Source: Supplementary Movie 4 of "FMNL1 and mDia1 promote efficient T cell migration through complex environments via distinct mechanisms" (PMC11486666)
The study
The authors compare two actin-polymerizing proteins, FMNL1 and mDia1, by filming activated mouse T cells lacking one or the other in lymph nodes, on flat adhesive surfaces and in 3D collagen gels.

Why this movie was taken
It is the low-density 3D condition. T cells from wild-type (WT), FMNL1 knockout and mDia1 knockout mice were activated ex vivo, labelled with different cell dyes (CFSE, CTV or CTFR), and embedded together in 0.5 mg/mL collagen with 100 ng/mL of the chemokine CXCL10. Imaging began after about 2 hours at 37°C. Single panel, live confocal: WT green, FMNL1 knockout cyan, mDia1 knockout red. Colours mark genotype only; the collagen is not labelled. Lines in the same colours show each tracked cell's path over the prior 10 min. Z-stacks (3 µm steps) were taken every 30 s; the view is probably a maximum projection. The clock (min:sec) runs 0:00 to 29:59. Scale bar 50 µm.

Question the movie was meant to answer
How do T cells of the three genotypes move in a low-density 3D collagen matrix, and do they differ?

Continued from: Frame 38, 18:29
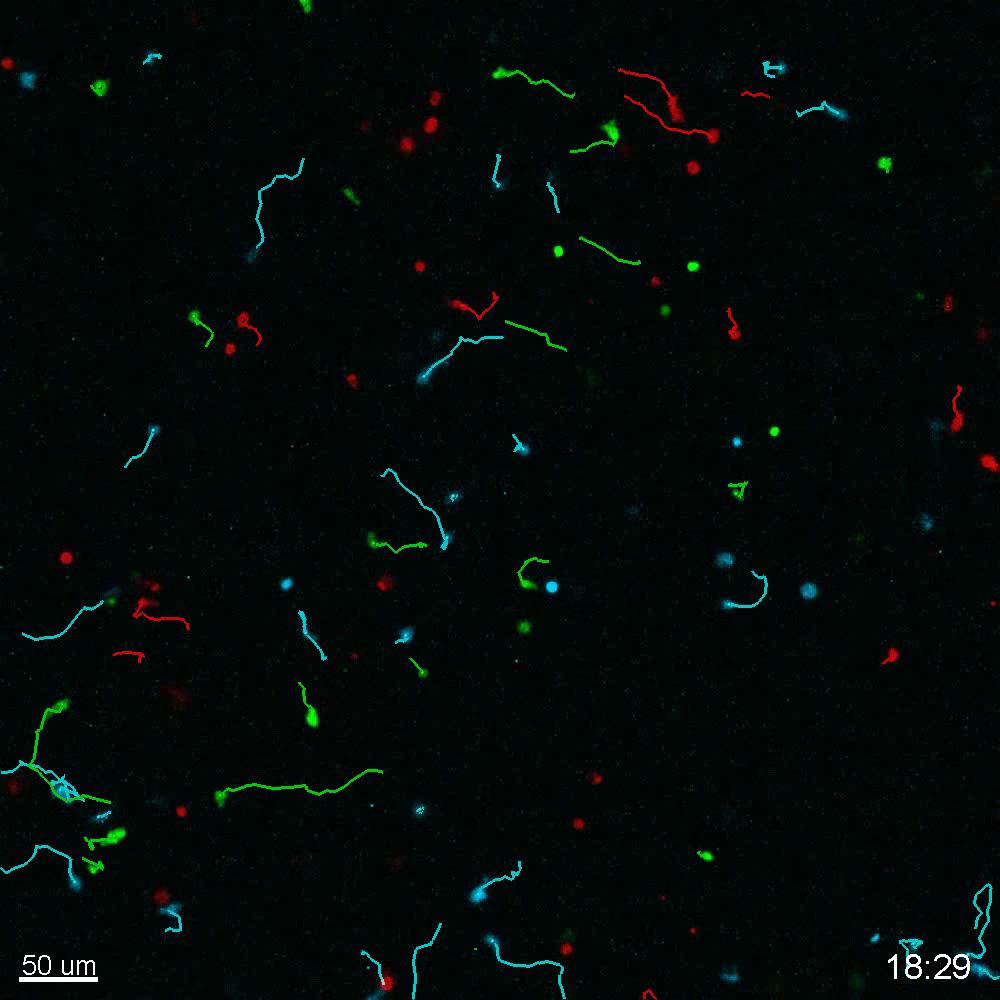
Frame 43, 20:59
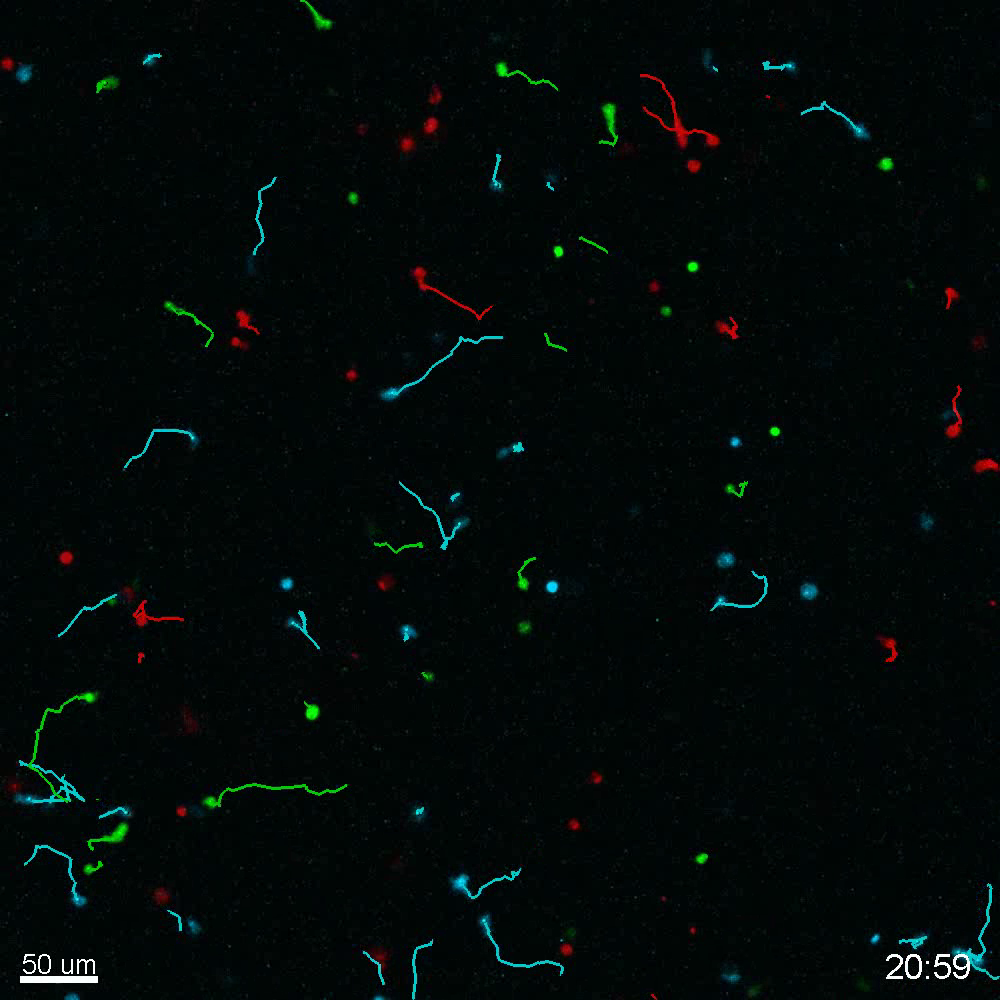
Even the most persistent T cell pauses. The long wild-type runner, whose ten-minute path is fairly straight and about 100 µm long, adds only about 8 µm and veers. Another wild-type cell goes from pear-shaped to round almost in place, probably as its polarity collapses. The best clear wild-type advances are about 19–22 µm.

FMNL1-knockouts now lead, with several at 24–27 µm. One turns sharply before its run, another nearly doubles back for about 18 µm, and one that had zigzagged in a small area finally leaves it. Losing FMNL1 therefore prevents neither persistence nor choosing a new front.

One mDia1-knockout covers most of roughly 24 µm in the first 90 s, matching the leaders, then slows beside a compact mDia1-knockout; the projection cannot prove contact. Another moves about 17 µm, but most others shift under 10 µm: only 4 of 32 followed mDia1-knockouts advance more than 10 µm, against 10 of 35 FMNL1-knockouts and 4 of 23 wild-type cells. Any mDia1 deficit relative to FMNL1-knockouts may thus lie in how often cells run, rather than in their top speed.

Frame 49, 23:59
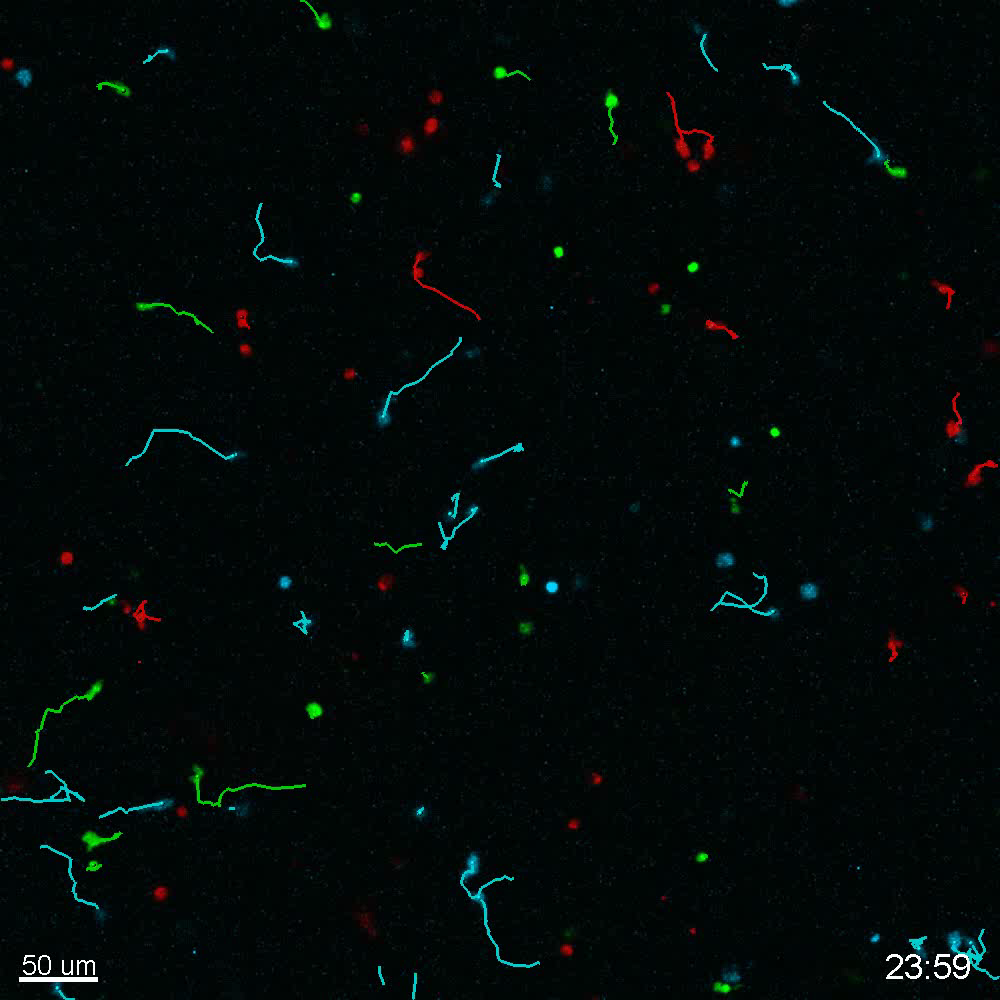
T cells without FMNL1 again make the longest runs, while mDia1-knockouts mostly linger, so the two formins do not look equally important in this gel. One FMNL1-knockout doubles back and ends about 35 µm away after 3 min; two others cover 28–29 µm, and another turns before adding roughly 24 µm. In all, 14 of 31 followed FMNL1-knockouts advance more than 10 µm, against 2 of 30 mDia1-knockouts. Most bright mDia1-knockouts shift only about 8–13 µm or less, and one crawls about 14 µm toward two others, forming a small group. One without a drawn path does move about 23 µm as it dims, probably while leaving the imaged depth, so running is rarer but not lost.

Wild-type cells show that a pause and a loss of direction need not end migration. The long runner turns nearly a right angle and crawls about 20 µm more. A large wild-type cell reverses by about 16 µm, probably building a new front at its former rear.

A round wild-type cell elongates and shifts about 10 µm as an FMNL1-knockout arrives beside it. Contact might have triggered this, but the projection cannot prove they touched.

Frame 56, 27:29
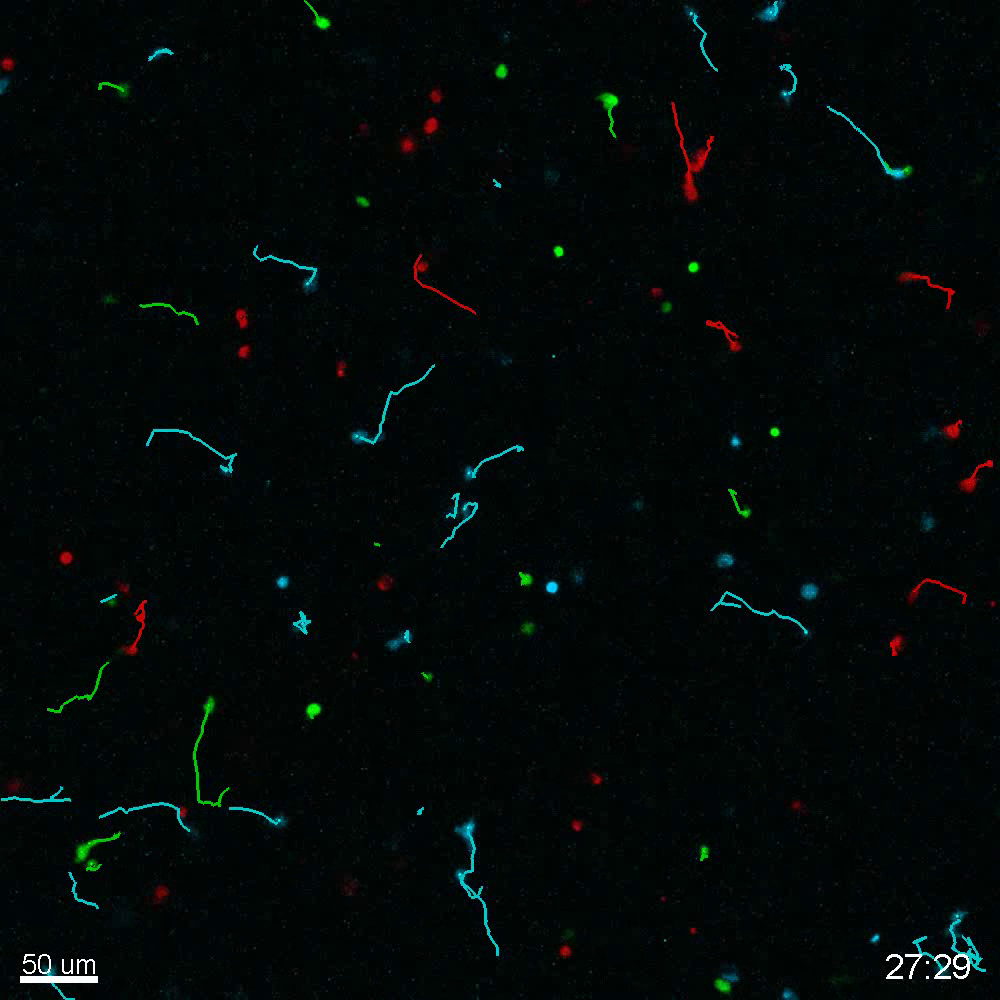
T cells lacking mDia1 can still start directed runs late in the movie, but few do. One crawls about 35 µm along a bent path in 3.5 min (near 10 µm/min). Three others advance or reverse by roughly 20 µm, including one that had been jittering in a small area until a single front apparently won. Only 5 of 28 followed mDia1-knockouts advance more than 10 µm, against 10 of 29 FMNL1-knockouts, so top runs recover while the hint of rarer running stands. The round mDia1-knockout cluster still stays put.

Wild-type cells have largely stopped or left view: only 2 of 23 advance more than 10 µm. The long wild-type runner regains a fast, fairly straight course after its right-angle turn, adding about 45 µm (near 13 µm/min), so turning cost it little. Another wild-type cell moves about 20 µm and fades, probably leaving the imaged depth, while several round ones remain still.

FMNL1-knockouts keep crawling, the best covering about 25 µm. One bends its path beside a stationary mDia1-knockout, perhaps steering round it. The FMNL1-knockout that reached a wild-type cell now overlaps it in projection; they may be moving in contact, or share a gap in the collagen.

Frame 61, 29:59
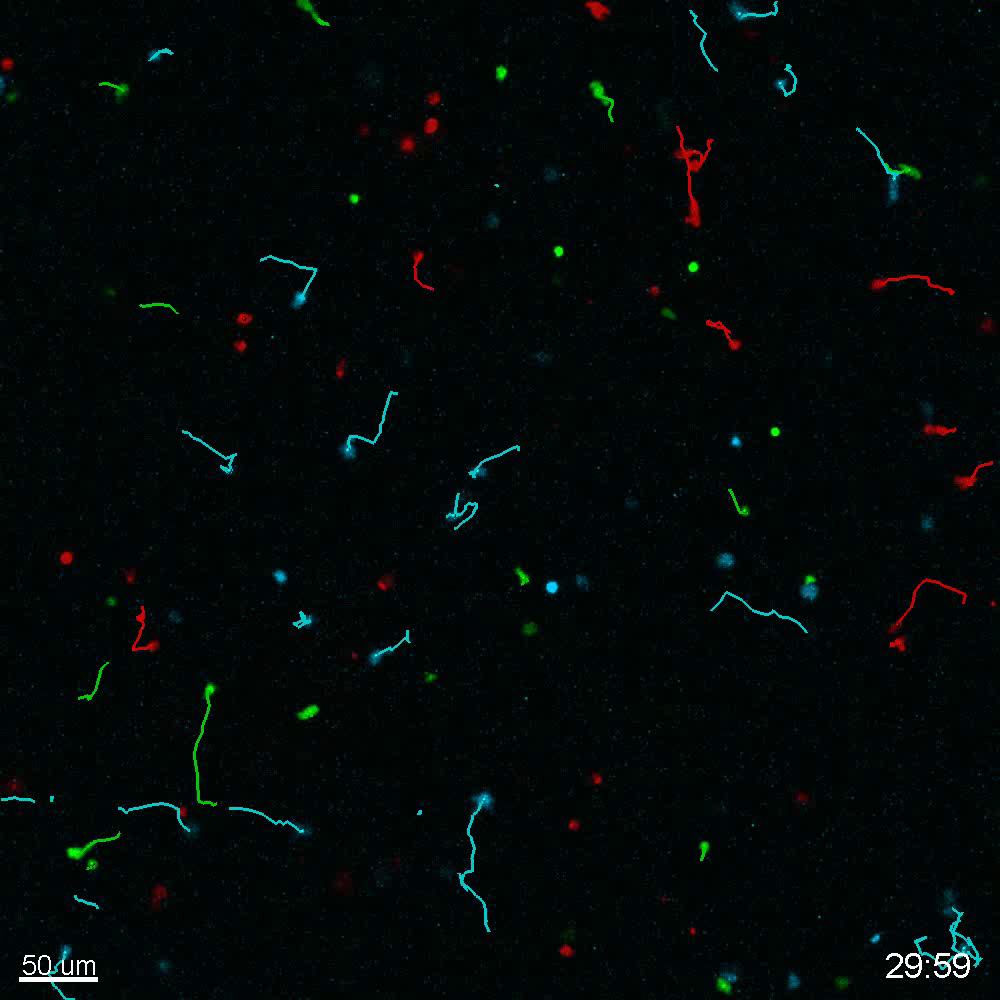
T cells without mDia1 finish with some of the longest runs here, though such runs stay rare among them. One crawls about 24 µm in 2.5 min (near 10 µm/min) until it lies beside another mDia1-knockout. A second adds about 20 µm and a third roughly 15–18 µm, while another turns sharply before moving on. Only 4 of 35 followed mDia1-knockouts advance more than 10 µm, against 8 of 30 FMNL1-knockouts, whose best cover a similar 20–23 µm, and 2 of 20 wild-type cells. The long wild-type runner slows to about 10 µm, and one round wild-type cell elongates only at the end without travelling.

The overlapping FMNL1-knockout and wild-type cell begin to part after about 5 min side by side: the knockout extends away from the stretched wild-type cell. Any contact was therefore not a brief brush, though the projection still cannot prove it.

Over 30 minutes, neither formin proves essential for polarizing, turning or running in this loose gel, probably because other actin nucleators suffice and wide pores demand little squeezing. Each genotype also keeps motionless cells, including the mDia1-knockout cluster. A lower share of running mDia1-knockouts is the main visible difference from FMNL1-knockouts; subtle differences in speed or persistence would need all tracks quantified in depth.

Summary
Activated T cells crawl through this loose collagen in bouts: a cell polarizes, runs, turns or stalls, then may polarize again. Actin assembly probably drives the front while contraction retracts the rear, though neither is labelled. At 0:00 round and elongated cells of all genotypes lie scattered. By 8:29 each genotype has runners, and CXCL10 imposes no obvious common direction. The best short runs reach 13–14 µm/min in wild-type and FMNL1-knockout cells (8:29, 13:29) and about 10 µm/min in mDia1-knockouts.

One wild-type cell travels roughly 120 µm in the ten minutes before 15:59, pauses near 20:59, turns almost at right angles and runs again by 27:29. FMNL1-knockouts turn sharply or double back and then run straight. mDia1-knockouts mostly linger around 23:59, but a few move off by 27:29–29:59. Some cells of every genotype stay round and in place throughout, including an mDia1-knockout cluster, so the moving cells are not simply drifting with the gel.

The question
The movie answers partly. It clearly shows that T cells lacking either formin can polarize, run and turn in low-density collagen (8:29, 15:59, 20:59, 29:59). Whether they do so equally often is less certain. Counting all visible cells, wild-type cells advance more than 8 µm in 29% of 2.5-min windows, FMNL1-knockouts in 32% and mDia1-knockouts in 18%, whereas the windows that pass this mark cover similar distances (medians about 14, 15 and 13 µm). Losing mDia1 thus seems to make running rarer, with little effect on typical run speed. Resampling cells supports the gap to FMNL1-knockouts but leaves the gap to wild-type uncertain.

A companion low-density movie with the dyes reassigned and a DMSO vehicle gives 39% wild-type, 32% FMNL1-knockout and 30% mDia1-knockout, so any deficit in loose gel is small. In the companion 2.0 mg/mL gel the shares fall to 12%, 13% and 5%. In other work, T cells lacking mDia1 on ICAM-1 lost displacement and straightness more than velocity (PMC3832380), and FMNL1-deficient T cells were impaired through 3 µm but not 5 µm pores (PMC7308091), which fits an FMNL1 role that wide pores hide. Movement in depth is hidden, and replicate gels with 3D tracks are still needed.

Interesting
1. Wild-type running becomes rarer. Wild-type cells advance in 40% of windows in the first third of the movie, 27% in the second and 17% in the last, while FMNL1-knockouts hold steady or rise. At least seven wild-type runners fade from view, probably by leaving the imaged depth, and mostly stationary cells are left behind. Wild-type signal stays nearly constant overall, which argues against simple bleaching, and wild-type cells show no such decline in the dye-reassigned companion movie. I am fairly sure of the decline; loss in depth is my leading guess, with dye-related light damage or fading chemokine responsiveness still possible. Imaging deeper and varying illumination would separate these.

2. T cells stop without always going inert. Three compact wild-type cells become lobed without travelling at 18:29, and a long runner pauses, turns and recovers its speed. Competing fronts, or fibres that limit the available routes, could explain this (moderate confidence). Live F-actin and myosin reporters with labelled collagen would test it.

3. Every genotype contains a persistently immobile subset: at least four wild-type, eight FMNL1-knockout and eleven mDia1-knockout cells, the mDia1 cluster among them, keep their place from start to end. They could be dying, poorly activated or low in CXCR3. More such cells in one preparation could also lower its share of runners without any formin effect. I am confident they stay put, not why. Viability dye and activation or CXCR3 staining, matched to tracks, would tell.

